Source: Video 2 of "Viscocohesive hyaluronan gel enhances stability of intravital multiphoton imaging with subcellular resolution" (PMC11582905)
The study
The authors try surgical-grade hyaluronan gel in place of water between a water-immersion objective and living tissue, and compare two-photon imaging with the two media in mouse brain, mouse eye and bead samples.

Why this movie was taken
It is the gel half of a water/gel pair of timelapses of the retina in living, isoflurane-anaesthetised CX3CR1-eGFP/+ mice, imaged through the exposed sclera. Green is EGFP in microglia (excited at 930 nm). Single panel. Each timepoint is a stack 30 µm deep in 2 µm steps, about 120 µm below the eye surface, shown in the paper as a projection. Stacks were 15 s apart; the printed clock (mm:ss) runs from 00:00 to at least 58:30. Laser power and detector gain were constant and the gel was not replenished. Whether a coverslip was used here is not stated. Scale bar 25 µm.

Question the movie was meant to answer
How does the image of the microglia, including signal against background, behave over about an hour with this immersion medium?

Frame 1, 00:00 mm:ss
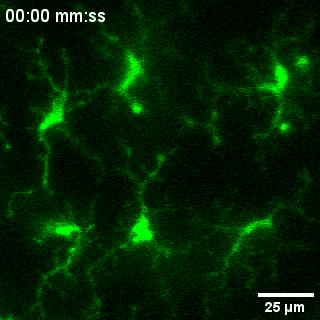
Microglia, the retina's resident macrophages, carry EGFP here from one Cx3cr1 allele, while the other still makes the fractalkine receptor that responds to neurons. In healthy retina, microglia divide the tissue into territories: somata stay nearly still while actin-driven processes extend and retract over minutes, sampling synapses and clearing debris. Local ATP release draws tips in through P2Y12, and sustained injury makes cells retract branches and round up. Isoflurane may alter this surveillance: it suppressed motility in brain slices but lengthened processes in living cortex (PMC6513965).

The experiment asks whether gel coupling keeps these cells visible for an hour. Fine processes, holding little EGFP, should fade into background before the somata, several of which are saturated. Fading alone would therefore not mean retraction, whereas reshaped branches in a steady image would.

At the start the cells look ramified and probably surveying. About six bright cell bodies or thick proximal segments sit roughly 35–65 µm from their nearest neighbours, with little overlap, and the lower central cell sends up a trunk that forks. Slender branches stand out against a dark background. Three compact round bodies near the two upper cells could be bulbous tips, processes running along the depth axis, or separate EGFP-positive profiles; the projection cannot distinguish them. One frame cannot show motility.

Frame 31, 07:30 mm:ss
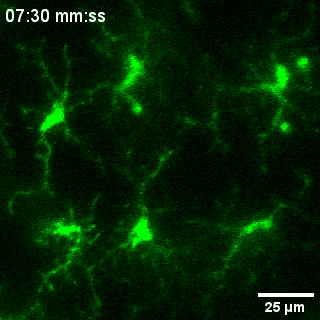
The microglia are surveying: over seven and a half minutes their cell bodies hold position while fine branches remodel, which fits local actin turnover rather than migration. In the lower central cell's fork the left arm thins, losing about 40% of its signal above local background by four to five minutes, yet it can still be traced to the same length, about 12 µm from the fork. The right arm meanwhile keeps its swelling, and its thin tip reaches roughly 2 µm further. Because sister arm and neighbouring branches stay bright, thinning of the left arm or a slight tilt in depth is likelier than general fading or full retraction. Beside the lower left cell, short processes grow clearer by two to four minutes and then vary.

No cell rounds up, and no tips converge on one spot, so nothing suggests an injury response. The three round bodies have barely moved, making actively probing tips less likely. Fine branches still stand out against the background, which is unchanged, so the gel shows no loss of signal yet.

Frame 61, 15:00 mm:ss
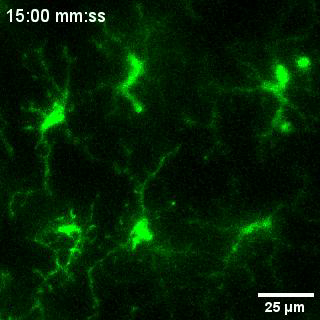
The microglia survey vigorously from fixed positions, and the lower central cell gives a clear case of a process retracting and regrowing. Between 9:00 and 10:30 its descending process shortens tip first, from about 20 to 13 µm beyond its bend, while EGFP brightens in the remaining stub, probably as cytoplasm is drawn back. It then regrows along the same path to its former length by about 14:30, near 2 µm per minute. A fixed EGFP-positive spot beside the tip and the cell's other arms stay visible, so local cytoskeletal remodelling fits better than a depth shift.

The same cell's left arm pushes out from about 11 to 17 µm beyond the fork after 13:00, while the right arm gains only 1–2 µm. The thin process spanning the gap between the upper left and upper central cells weakens after about ten minutes.

The upper central cell's neck to its round body brightens by 15:00, so that body is probably the bulbous end of its own process; the other two stay compact.

Fine branches remain resolved and signal is within about 4% of the start, arguing against general loss.

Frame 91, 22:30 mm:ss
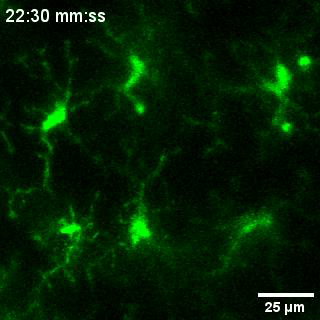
The microglia are still surveying from fixed positions, with no rounding up or shared target for their tips. The lower central cell's descending process retracts a second time: just after 16:00 it shortens tip first, from about 20 to 11 µm beyond its bend within roughly a minute, then creeps back to about 8 µm by 22:00 without regrowing. The fixed EGFP-positive spot beside its former tip stays visible to about 20:00, so real retraction is likelier than tissue leaving the imaged depth.

Other branches change less. The left arm keeps most of its new length until about 22:00 while its brightness fluctuates, and the thin process between the upper left and upper central cells reappears, so its earlier fading was not lasting.

The lower left cell's bright outer end has dimmed gradually since the start while its core stays bright, so slow depth drift probably runs alongside this remodelling. Mean signal is still about 90% of its starting level. At 22:30 the lower central and lower right cells blur while the left-hand cells stay sharp, so tissue motion or a depth shift probably explains their weaker branches there.

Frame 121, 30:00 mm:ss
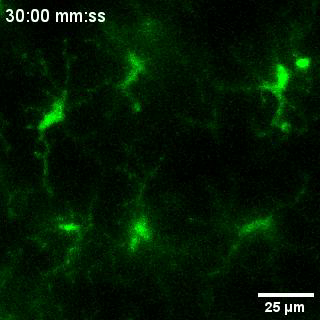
The microglia probably hold their shape and position while the retina, or the focus, shifts in depth. The lower left cell's bright body goes from about 9 to 16 µm long between 23:00 and 23:30, gaining a broad end, stays long to about 26:30, and is narrow again by 27:30. The separate round body by the upper right cell, over 100 µm away, does the reverse in the same steps, dimming and then returning. Opposite, synchronised, reversible changes, each complete within about a minute, fit tissue moving or tilting through the stack better than a soma swelling and shrinking, and suggest that the two profiles lie near opposite limits of the imaged depth.

The lower central cell's descending process does not regrow during this excursion; its far portion stays absent, so its retraction still looks real.

A shared loss of light has also begun. Mean signal falls from about 90% to 71% of its starting level, in dark background and cells alike. The upper right soma looks steady because it is nearly saturated, but the unsaturated round body beneath it loses about a third. The left-hand cells fade more, so depth shift probably adds to their loss.

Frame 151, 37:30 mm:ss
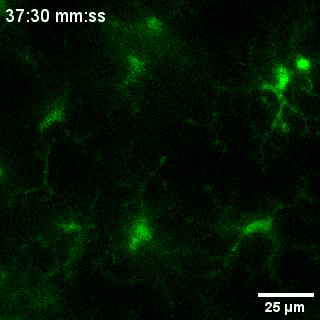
The microglia probably keep their shape while the retina shifts or tilts further and the light reaching or returning from them keeps falling. The upper left cell stays bright until about 34:00, then its soma loses nearly half its signal by 34:45 and, apart from a brief rebound near 35:30, stays dim; the upper central cell and its bulbous end fade too. Over the same minutes a rounded EGFP-positive profile, perhaps another microglial soma or process, brightens above the upper central cell and peaks near 35:00. The lower right cell holds steady, and the upper right cell shows more fine branches at 35:00–36:15. Opposite changes in different cells cannot come from signal loss alone.

The upper left cell's descending process weakens at its base and small loop while its far end, and the side branch joined there since the start, stay visible. That is the reverse of tip-first retraction, so the soma end has probably left the imaged depth.

Mean signal drops from about 71% to 54% of its starting level, and the background falls with it, so a general loss is now substantial. No cell rounds up.

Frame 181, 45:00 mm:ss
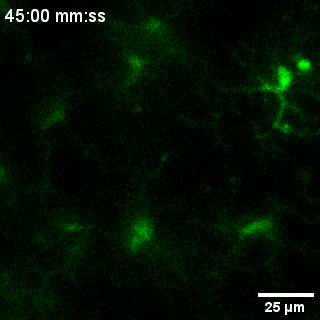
The retina probably still rocks in depth while its microglia hold their shape. The upper left cell partly brightens by 38:45–40:00, though to little more than half its level at 30:00, and its descending process is again traceable from the soma until about 41:15 before both fade. The upper central cell's bulbous end returns and fades similarly, while the profile above it weakens and then partly recovers. Such reversals argue against retraction.

The upper right cell gives the best evidence of surveillance. Along a side arm of its descending branch, a bright front moves outward from about 8 to 12 µm between 38:15 and 40:30 and then weakens. The arm's thin outer part was already traceable, so thickening or flow of cytoplasm is as likely as new growth, and tilt could contribute. The round body beside the branch tip is compact, so the branch end looks hooked.

By 45:00 mean signal is about 41% of its starting level, down from 54%, and background falls with it, so a general loss now underlies the local changes. No cell rounds up.

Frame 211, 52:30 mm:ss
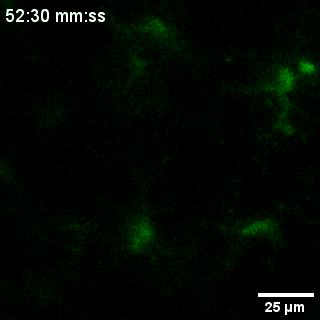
The microglia probably keep their form, but far less of their EGFP signal now reaches the detector: the field's mean falls from about 41% to 17% of its starting level. The upper right cell, whose near-saturated soma had earlier hidden the drop, loses more than half its signal after about 46:00, its horizontal process and descending branch weakening in place. The lower central cell dims too, its long thin upward process fading out by about 52:00, and the upper left cell is almost gone. Losing faint processes while somata stay put, with no rounding up, argues against coordinated retraction.

Because the background darkens as well, continuing a fall already seen in earlier intervals, poorer light delivery or collection through the gel or eye tissue is plausible; bleaching could contribute. Depth shift still matters: the profile above the upper central cell loses little while that cell drops by more than half.

From 50:00 the upper right cell shows line-to-line jitter and its neighbouring round body becomes clearly elongated, so tissue motion, perhaps respiratory, probably smears them. Surveillance can no longer be judged reliably here.

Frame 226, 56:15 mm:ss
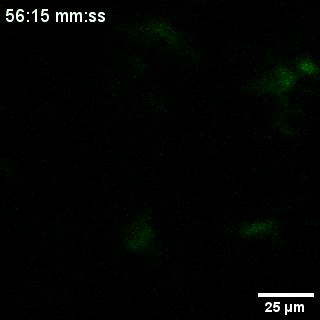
The microglia still visible probably remain in place and intact while the light reaching or returning from them keeps falling. All of them now dim together and smoothly, the field's mean dropping from about 17% to 6% of its starting level, yet the lower central, lower right and upper right cell bodies keep their positions. The profile above the upper central cell, which had held up, fades too. That weakens depth shift as the main cause, since tilt earlier dimmed some profiles while brightening others.

The upper right cell's descending branch loses its crisp foot from about 55:00, but a faint blur still runs along its full length at 56:15, so it has not simply retracted. Fading with loss of sharpness suggests worsening optics, perhaps from drying or thinning gel, altered sclera or defocus. Two-photon excitation scales with intensity squared, so modest losses would cost much signal. Bleaching may contribute but would not itself blur edges.

No cell visibly rounds up, but fine-process motility is now unreadable, and the left-hand cells are too dim to judge.

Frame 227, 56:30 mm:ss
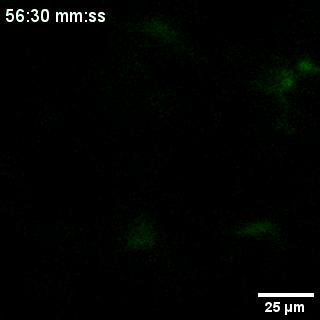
The microglia show no clear biological change over these 15 seconds, a single stack interval. In other work, surveying tips move about a micrometre or two per minute, so they would advance less than half a micrometre here, too little to read in this blurred, dim image.

The lower central and lower right cell bodies and the profile above the upper central cell hold position. The upper right cell's descending branch can still be traced faintly from soma to foot, which again argues against retraction. Its soma looks patchier and its brightest part shifts by about 2 µm, but tissue motion or photon noise is likelier than cell movement on this timescale.

Signal looks slightly weaker still, within frame-to-frame variation. The left-hand cells remain essentially undetectable, so whether they persist is inference rather than observation.

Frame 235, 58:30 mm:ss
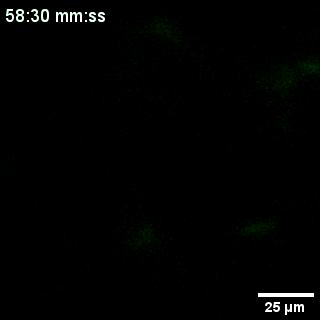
The microglia probably still hold their EGFP, but even less of its light is now recorded. The four profiles still visible, at least 50 µm apart, dim together by about 40–65% over two minutes while staying within about 2 µm of their places. Cells normally turn over EGFP across hours or longer, and rupturing cells would be expected to lose it one by one, so a shared optical loss fits better. Bleaching alone fits poorly, since it should slow as excitation weakens.

The lower central soma looks smaller because its dim margins drop out, not because it rounds up. The upper right cell's descending branch breaks into patches, yet a trace of its foot remains at 58:30, again arguing against simple retraction. That soma remains dimmer than its neighbouring round body, as it has been for several minutes, so defocus or motion probably still adds to the loss.

After nearly an hour, surveillance is unreadable. This movie alone cannot separate gel failure from changes in the eye.

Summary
Retinal microglia, EGFP-labelled from one Cx3cr1 allele, keep their somata in place while processes sample their surroundings. From 00:00 to 22:30 the cells are ramified and surveying. The clearest event is in the lower central cell: its descending process retracts by about 7 µm between 9:00 and 10:30, regrows along the same path by about 14:30 at roughly 2 µm per minute, and retracts again just after 16:00 without regrowing, while its left arm extends about 6 µm after 13:00. From 23:15 to 27:15, opposite, reversible changes in distant cells point to retina or focus shifting through the imaged depth. A shared fall in signal is under way by 30:00. By 37:30 the left-hand cells have dimmed further while another profile brightens above the upper central cell; partial recoveries follow around 38:45–41:15. By 58:30 only four profiles or pairs remain detectable, within about 7 µm of their earlier positions. No cell visibly rounds up and no tips converge, so no injury response was seen, but late motility is unreadable.

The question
Answered partly. Mean signal stays within 5% of its start for about 16 minutes, then falls to 90% at about 21:30, 71% at 30:00, half at 40:45, a quarter at 50:15 and 5% at 56:30. The background darkens too, so the loss is not rising haze; saturated somata hide its early part. The recorded image therefore does not stay stable for an hour. In the partner movie, presumably water, a different field holds for about 11 minutes, reaches half at 18:30 and 5% at 23:15, and is blank by about 26:00. The present movie thus lasts roughly twice as long and fades more slowly, which agrees with its assignment to gel. Both media assignments still rest on file order, and one movie each gives no measure of variation. A similar all-field fade in both suits progressive coupling loss, but defocus, altered sclera and bleaching are not excluded.

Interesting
1. The lower central cell's descending process retracts, regrows along the same path and retracts again within about 8 minutes, so it may be revisiting one target under isoflurane. Confidence is high that its visible length changes and moderate that this is true retraction, because the stack is projected. Test with unprojected stacks and vessel or synapse labels, and awake or differently anaesthetised mice.

2. The upper central cell's process ends in a bulb that holds position at least from 00:00 to 22:30. It could be a stable contact with a vessel or neuron, or a process turning along the depth axis. Confidence is low. Test with unprojected stacks and vessel or synapse labels.

3. The round body about 12 µm from the upper right soma seems unusually close for tiled microglia, and it dims and returns between 23:15 and 27:15 while that soma stays bright. It could be a second microglia at another depth, a vessel-associated macrophage or part of the same cell. Confidence is low to moderate that it is separate. Test with depth reconstruction and P2RY12 and CD206 staining.

